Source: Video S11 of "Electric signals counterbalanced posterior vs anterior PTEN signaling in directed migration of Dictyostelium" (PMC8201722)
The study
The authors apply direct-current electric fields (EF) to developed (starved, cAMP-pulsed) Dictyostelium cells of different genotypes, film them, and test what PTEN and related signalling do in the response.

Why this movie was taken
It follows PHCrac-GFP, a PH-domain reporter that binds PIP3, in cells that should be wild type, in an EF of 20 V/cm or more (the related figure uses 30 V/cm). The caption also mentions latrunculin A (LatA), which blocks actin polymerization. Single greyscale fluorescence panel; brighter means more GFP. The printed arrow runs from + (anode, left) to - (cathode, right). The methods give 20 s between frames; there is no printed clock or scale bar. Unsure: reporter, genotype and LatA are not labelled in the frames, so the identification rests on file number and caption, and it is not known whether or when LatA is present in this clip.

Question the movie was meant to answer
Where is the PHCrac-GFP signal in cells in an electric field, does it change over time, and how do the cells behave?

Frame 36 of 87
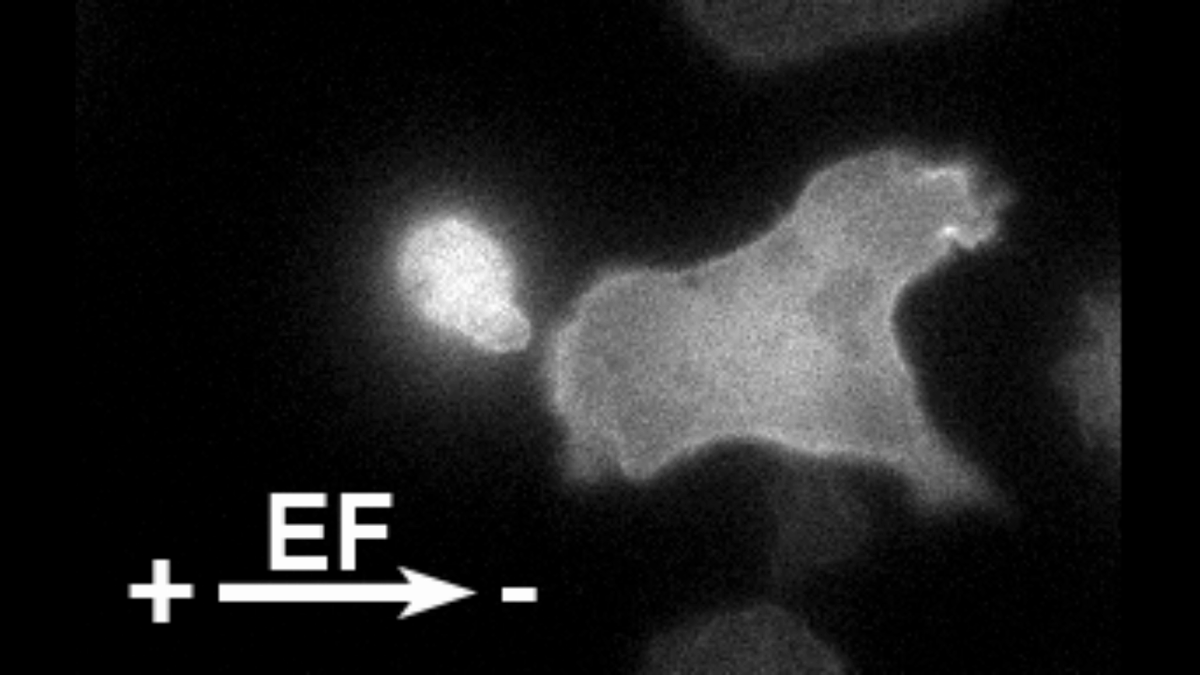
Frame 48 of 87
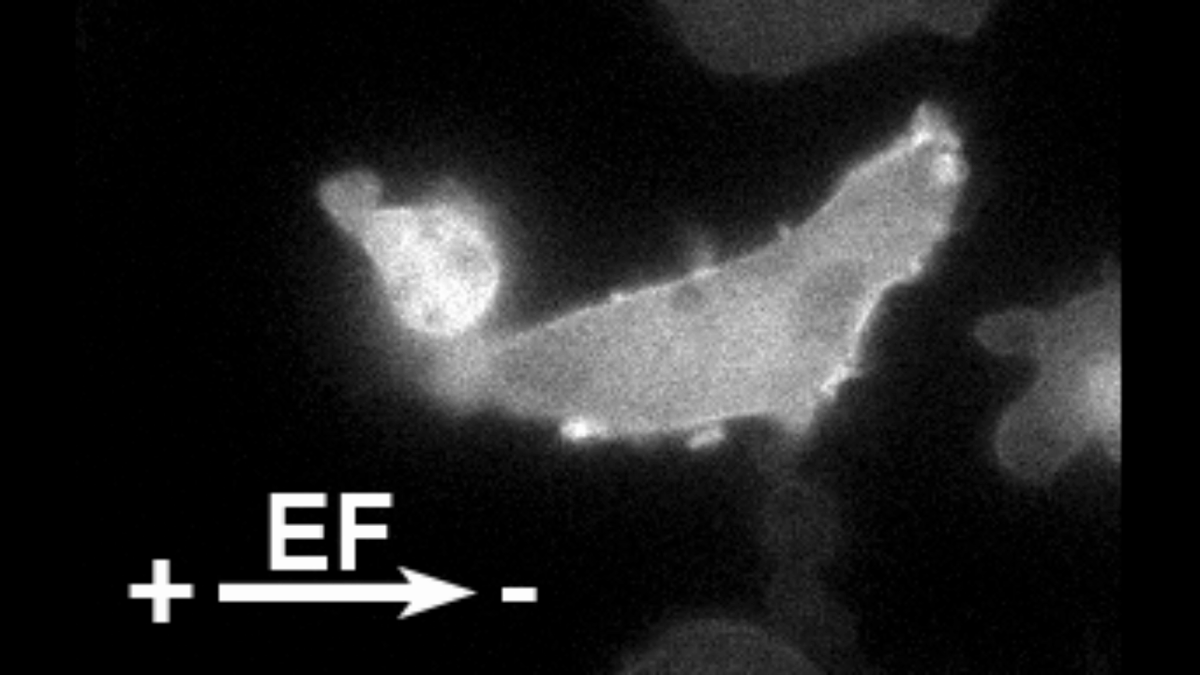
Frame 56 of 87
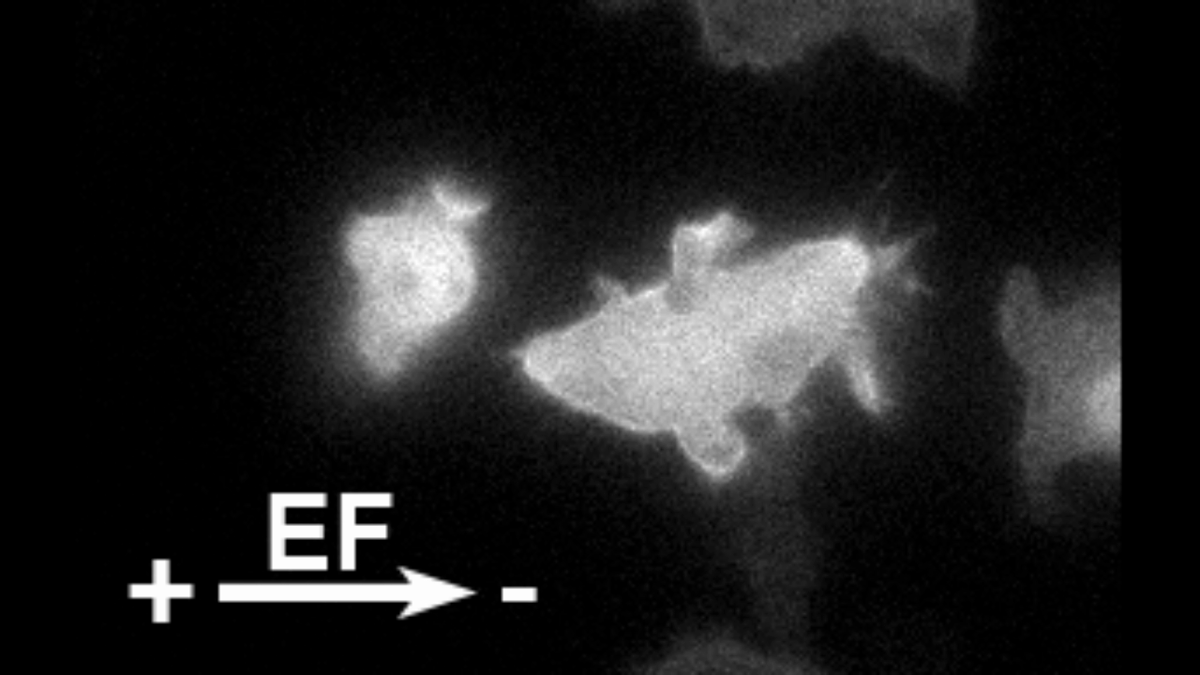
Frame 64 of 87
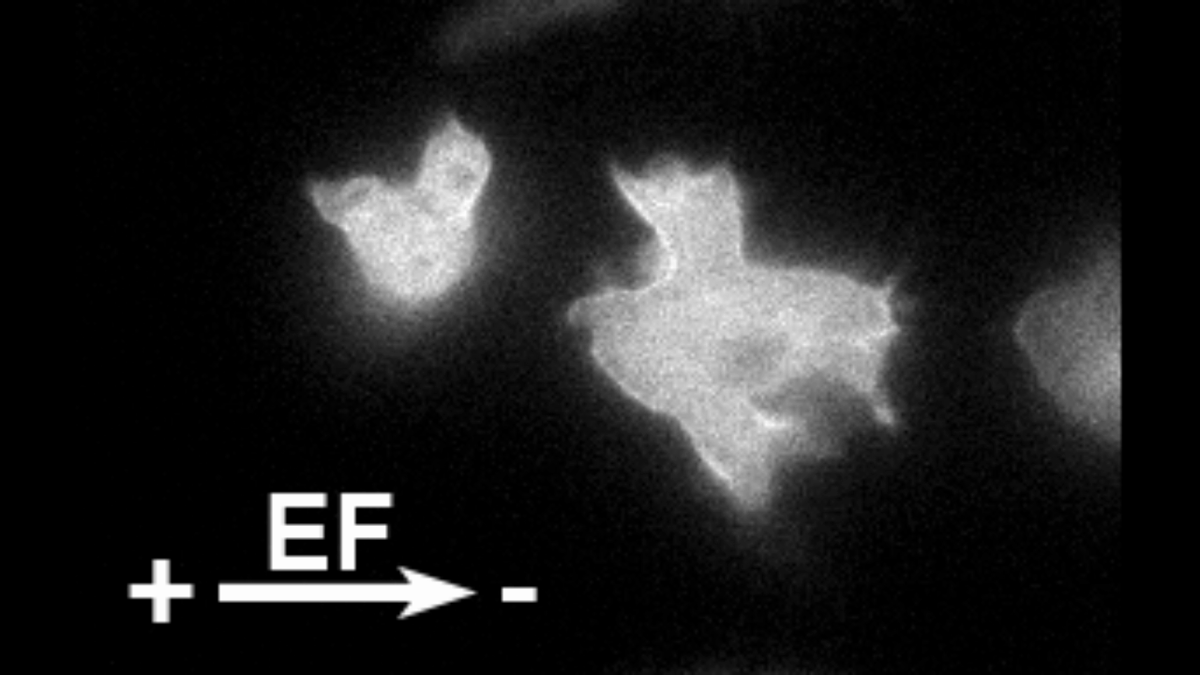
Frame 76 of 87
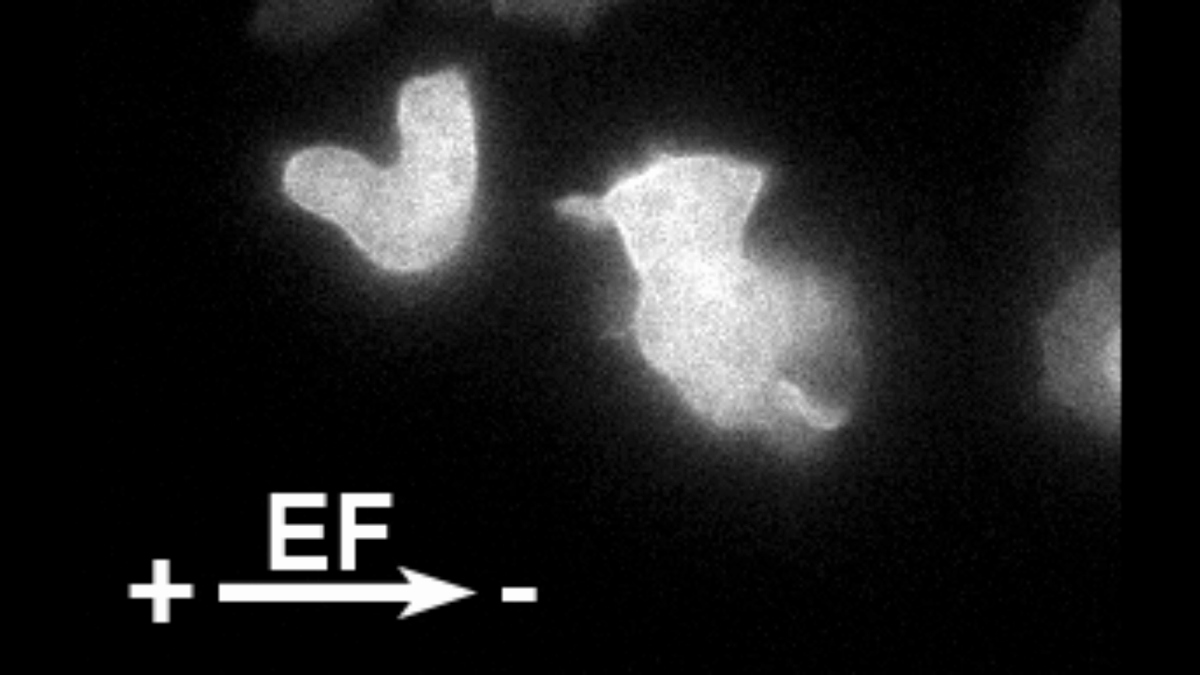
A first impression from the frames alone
Several cells change behaviour in the same few images. Seen: over about four or five distinct images the large cell gives up its two-ended stretch, becomes spiky and starts flank lobes. The small neighbour swaps its anodal process for ruffled flaps. The dim cell above gains a jagged margin. The cell on the cathode side stops advancing toward the anode and later draws back slightly. The earlier notes treat each cell alone. Established: developed Dictyostelium relay cAMP, and a uniform cAMP rise causes a contraction ('cringe') followed by new pseudopods. Inference: a shared event, such as a cAMP wave, a step in the field, flow or heating, may have reset all the fronts. If so, the large cell's switch would not be a steady-state response to a constant field. Chance coincidence remains possible with four cells, two of them poorly resolved.

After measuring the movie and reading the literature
Neighbouring amoebae change shape; shared trigger not shown
In one movie of mutant amoebae lacking PTEN in an electric field, four of four named cells changed shape within about 80 seconds, but edge movement was no more synchronous than chance, while a hint that most cells lost area around the same time leaves a shared cause untested rather than excluded.

The deciding tests cannot be run here: there is no cAMP or calcium reporter, current or flow record, relay block or second independent recording. Five cropped or partly overlapping cells in 20 distinct images are the whole sample.

Seen: 4 of 4 cells named by the reader change between f44 and f60. The large cell shortens and becomes spiky, the small one swaps an anodal process for flaps, the upper margin roughens, and the cathode-side cell stops at x about 968 and withdraws. A fifth, bottom cell withdraws smoothly.

Evidence against one event: the large cell had been shrinking since f32-36; the right cell still advanced to f48; only 1 of 5 cells has its clear turnover maximum at 48->52; and turnover is not more synchronous than time-shifted data (p 0.1-0.3). That burst test finds a 2-SD common burst in 98% of trials but a 1-SD burst in 25%. In the large cell, rim PHCrac relative to cytosol shows no rise beyond 1.04 and falls to 0.87, not what a cAMP pulse should give, although thickening and 20 s sampling could hide it.

Evidence for it: 4 of 5 cells have their steepest net area loss at f48-60, in the order large, bottom, upper and right; 5 of 5 lose area at 52->56; and mean area change over f44-60 is more negative than about 95% or more of shifted data. This was noticed after the fact, and the upper, bottom and right cells are leaving or cropped. The small cell's expansion is uncertain because its mask borrows part of the overlapping large cell. Small and upper cells keep their sharpness, but large, upper and right cells all sharpen at f48 and the large and right cells later blur, so a small focus shift remains possible.

Identity matters. The file is pixel-identical to that of Video S12, and its images appear in Fig. 5d and Fig. 6e,f as pten- (by eye). The captioned wild-type movie is under MOESM10. The paper already reports abundant, brief, unoriented pten- pseudopods, and spontaneous mode switches are known in another mutant.

Best reading, about 60%: mostly individual changes, with possible contact release in one pair. Whether a shared cue adds to this cannot be told; its nature is untested. The claim covers this one field only.

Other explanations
1) cAMP wave or cringe, about 12%. For: relay-competent cells; the area-loss cluster. Methods passages mention caffeine only for control runs and blots. Against: large cell shrinking since f32-36; right cell advancing to f48; the large cell's rim/cytosol PHCrac ratio goes 1.00, 1.04, 0.92, 0.87 (f44-56), no clear rise, though 20 s sampling and thickening could hide one. Measured in 1 of 5 cells.
2) Step in field, flow or heating, about 10%. For: could reach all cells, staggered area loss. Against: turnover burst absent in 3 of 5 cells at 48->52. Cannot be run: no logs.
3) Focus or stage shift as the main cause, about 8%. For: large, upper and right sharpen at f48, then large and right blur. Against: small and upper remain sharp through f56, and new flaps and spikes are resolved. Stage drift untestable: no fixed object.
4) Cropping and exit of upper, bottom and right cells making the area-loss cluster, about 10% as the main source of it; it would not explain the large and small cells.
5) Contact release in the large-small pair (2 of 5 cells): part of the best explanation; overlap at f44-52, parted by f56; area changes r=-0.52 over 19 intervals, partly forced by the shared mask boundary and not separately tested.

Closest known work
PMC8201722 (source, opened): nearest. Same cells and frames; reports many short-lived, unoriented pten- pseudopods. What is left as new is only the timing across cells, which is not established.
PMC9563996 (opened): single NF1-mutant Dictyostelium switch spontaneously between spread fan-shaped and amoeboid modes, with area and contour changes. Differs: other mutant, actin label, no field.
PMC8942472 (opened): PIP3/actin waves in giant cells in a field; used aca-null cells to avoid chemotactic relay. No multi-cell reset in the passages read.
PMC4938087, PMC10865387 (openings only, not opened): synchronized cAMP waves, about 6 min period in the second; not in a field or pten-.

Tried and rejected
Frames as independent samples (only 20 images). First, clipped segmentation, corrected in a check. MOESM13 as an independent control (same pixels). First sharpness run gave no output, rerun in a check. A sixth movie was refused. My first reading of the signed-area p=1.0 as null was wrong: it is an upper-tail value and points to area loss. Area correlations among right, bottom and upper cells (r 0.57-0.92, 6-11 points) are reported but not taken as proof: these cells are cropped.

